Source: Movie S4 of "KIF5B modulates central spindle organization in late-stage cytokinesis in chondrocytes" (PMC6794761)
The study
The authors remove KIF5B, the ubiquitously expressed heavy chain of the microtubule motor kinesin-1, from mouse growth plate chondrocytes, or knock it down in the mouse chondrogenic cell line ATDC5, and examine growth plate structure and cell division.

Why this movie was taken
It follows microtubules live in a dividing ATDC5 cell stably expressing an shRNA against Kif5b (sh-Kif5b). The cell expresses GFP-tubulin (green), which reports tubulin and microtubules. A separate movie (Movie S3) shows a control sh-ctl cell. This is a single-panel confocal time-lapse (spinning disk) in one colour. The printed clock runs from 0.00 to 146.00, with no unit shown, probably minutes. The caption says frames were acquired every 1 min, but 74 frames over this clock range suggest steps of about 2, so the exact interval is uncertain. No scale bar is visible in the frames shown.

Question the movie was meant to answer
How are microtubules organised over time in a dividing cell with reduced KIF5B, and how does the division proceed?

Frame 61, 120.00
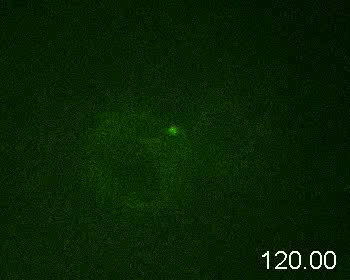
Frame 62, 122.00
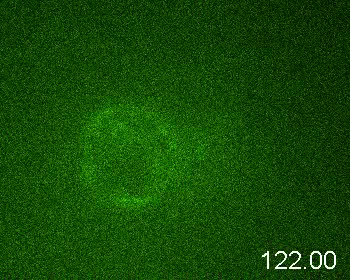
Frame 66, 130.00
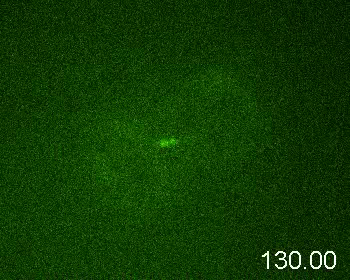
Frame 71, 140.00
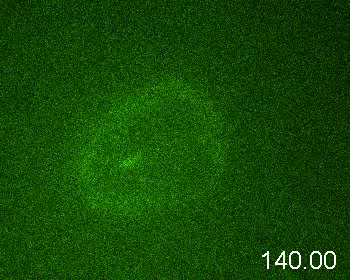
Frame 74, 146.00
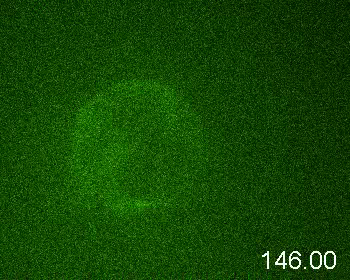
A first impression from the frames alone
The two lobes give way to one outline late, after a midbody had formed, suggesting furrow regression. Seen: two lobes at clock 132, one elongated outline with two dim interiors at 136, an egg shape with no visible boundary at 140, and a nearly round outline at 146. Known: an uncut bridge can reopen and give a binucleate cell, and the notes report a Kif5b-deleted chondrocyte in this study re-merging. Inference: regression came about 100 clock units after the rod compacted, so the failure would lie in holding or cutting the bridge, not in furrowing. The short tubulin streak at 140 lies in the focal plane. A bridge joining two vertically stacked cells should look end-on, as a spot, which mildly favours merging.

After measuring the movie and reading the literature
Two daughter cells seem to merge back
Just over two hours into filming, one dividing cell with reduced KIF5B appears to undo its division, its two joined daughters giving way to a single round outline, as the authors' own figure already shows.

The tests that would settle this cannot be run: the movie has one optical plane, no membrane or DNA marker, and stops soon after the event. Within those limits, the two-lobed cell does give way to one outline, 1 of 1 cells, and re-merging is the best reading at about 83%.

At clock 128 two closed rings lie in one plane. By 130-132 the midbody rod sits at their contact, by 134 the waist fills, and at 138-140 one continuous rim surrounds both former lobes. The outline shortens from 230 to 159 pixels and rounds, at every threshold tried. Paired daughters show a bright band between darker interiors in four earlier frames; at 140 that band is gone, though the same test misses a visible boundary at 128. The rod, in plane, lies about 57 pixels inside the joined outline at 138-140, which agrees with the first reader's argument.

Several measurements weaken the case. I first found the final outline equal in size to the undivided cell; that came from a contaminated edge. Rim fits give 51-55 pixels for the left daughter, mostly 56-62 for the right, and 65-67 for the final outline, against about 70 expected for a full merger. The outline is thus larger than either daughter, but not by much. An inner bright band persists at 142-146 and a notch at 142-144. A spread right daughter lying over a blurred partner therefore keeps about 13%. Two frames with a continuous rim and an in-plane rod argue against it.

Among the other movies, the one Kif5b-deleted chondrocyte re-merges and neither of two controls does. These are chosen examples and give no rate.

The source paper already holds the result. Fig. 6e outlines this cell as two lobes at 132' and one at 146', and the text counts 7.5% of knockdown divisions fusing back during abscission after normal furrowing. The inference that the bridge fails and not the furrow is the authors' too, and fits their normal contractile ring and thinned Flemming body. Furrow regression giving binucleate cells is known from other lesions.

What remains is small: the rod still exists as the lobes join, and shows inside the outline in two frames before falling to near noise. It hints that the bridge reopened around a weakened bundle. Why the membrane let go, and whether KIF5B loss caused it here, is untested. The finding is real, correctly read in the main, and published.

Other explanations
1. The larger right daughter, somewhat spread, in focus over a blurred left daughter: about 13%. For: daughters roll in and out of focus at 104-124; right-daughter fits reach 62 px against 64.6-67.1 finally; at 142-144 a small lobe with a bright spot sits at the left edge. Against: the continuous rim enclosing both former lobes at 138-140, the missing mid band at 140, and the rod lying within the plane.
2. Two daughters tightly pressed in one compact outline, still separated by a membrane not resolved by tubulin: about 4%. For: the inner band at 142-146. Against: at 140 the interior is open around the rod.
3. Focus or display artefact: under 1%. Rescaling cannot produce an ordered shape change over seven frames.
Cause, separate from the merging: light damage instead of KIF5B loss. Against: 1 of 1 control imaged over the same clock range did not regress. Not testable with one cell each.

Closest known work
Nearest: PMC6794761 (source, opened): same cell, same outcome in Fig. 6e, plus counts of fused-back cells. What is left beyond it: the 134-144 frames and the rod inside the outline at 138-140 (1 cell, 2 frames).
PMC5412395 (opened, passages): v-Src cells become binucleate by furrow regression, seen by time-lapse; same kind of event, other cause.
PMC5192180 (opened, passages): loss of PKC-epsilon/Aurora B S227 signalling gives abscission failure and binucleate cells, scored live.
PMC10444880 (opened, passages): alpha-parvin loss gives binucleated chondrocytes without an obvious midbody defect.
PMC12886786 (opened, passages): septins anchor the ingressed furrow at the bridge and prevent regression.
PMC6778137 (opened, passages): PP1beta/MYPT1 loss gives multinucleate HeLa cells.

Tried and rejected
Claim withdrawn: that the final outline regains the mother cell's size; rim fits give 64.6-67.1 px, not 74. Solid masks at 0.5-0.6 broke up in several of f69-f74, replaced by convex hulls, which can hide a notch. Wider-window rim fits failed on the spindle-filled mother cell, and on left arcs at 138-142, where residuals are 2.6-3.4 px. Waist ratio alone is not diagnostic. The partition test missed the visible boundary at 128, so its negative at 140 is supporting evidence only. Brightness over time was not used because the display appears rescaled. Nuclei were not counted from dark interiors without a DNA marker.

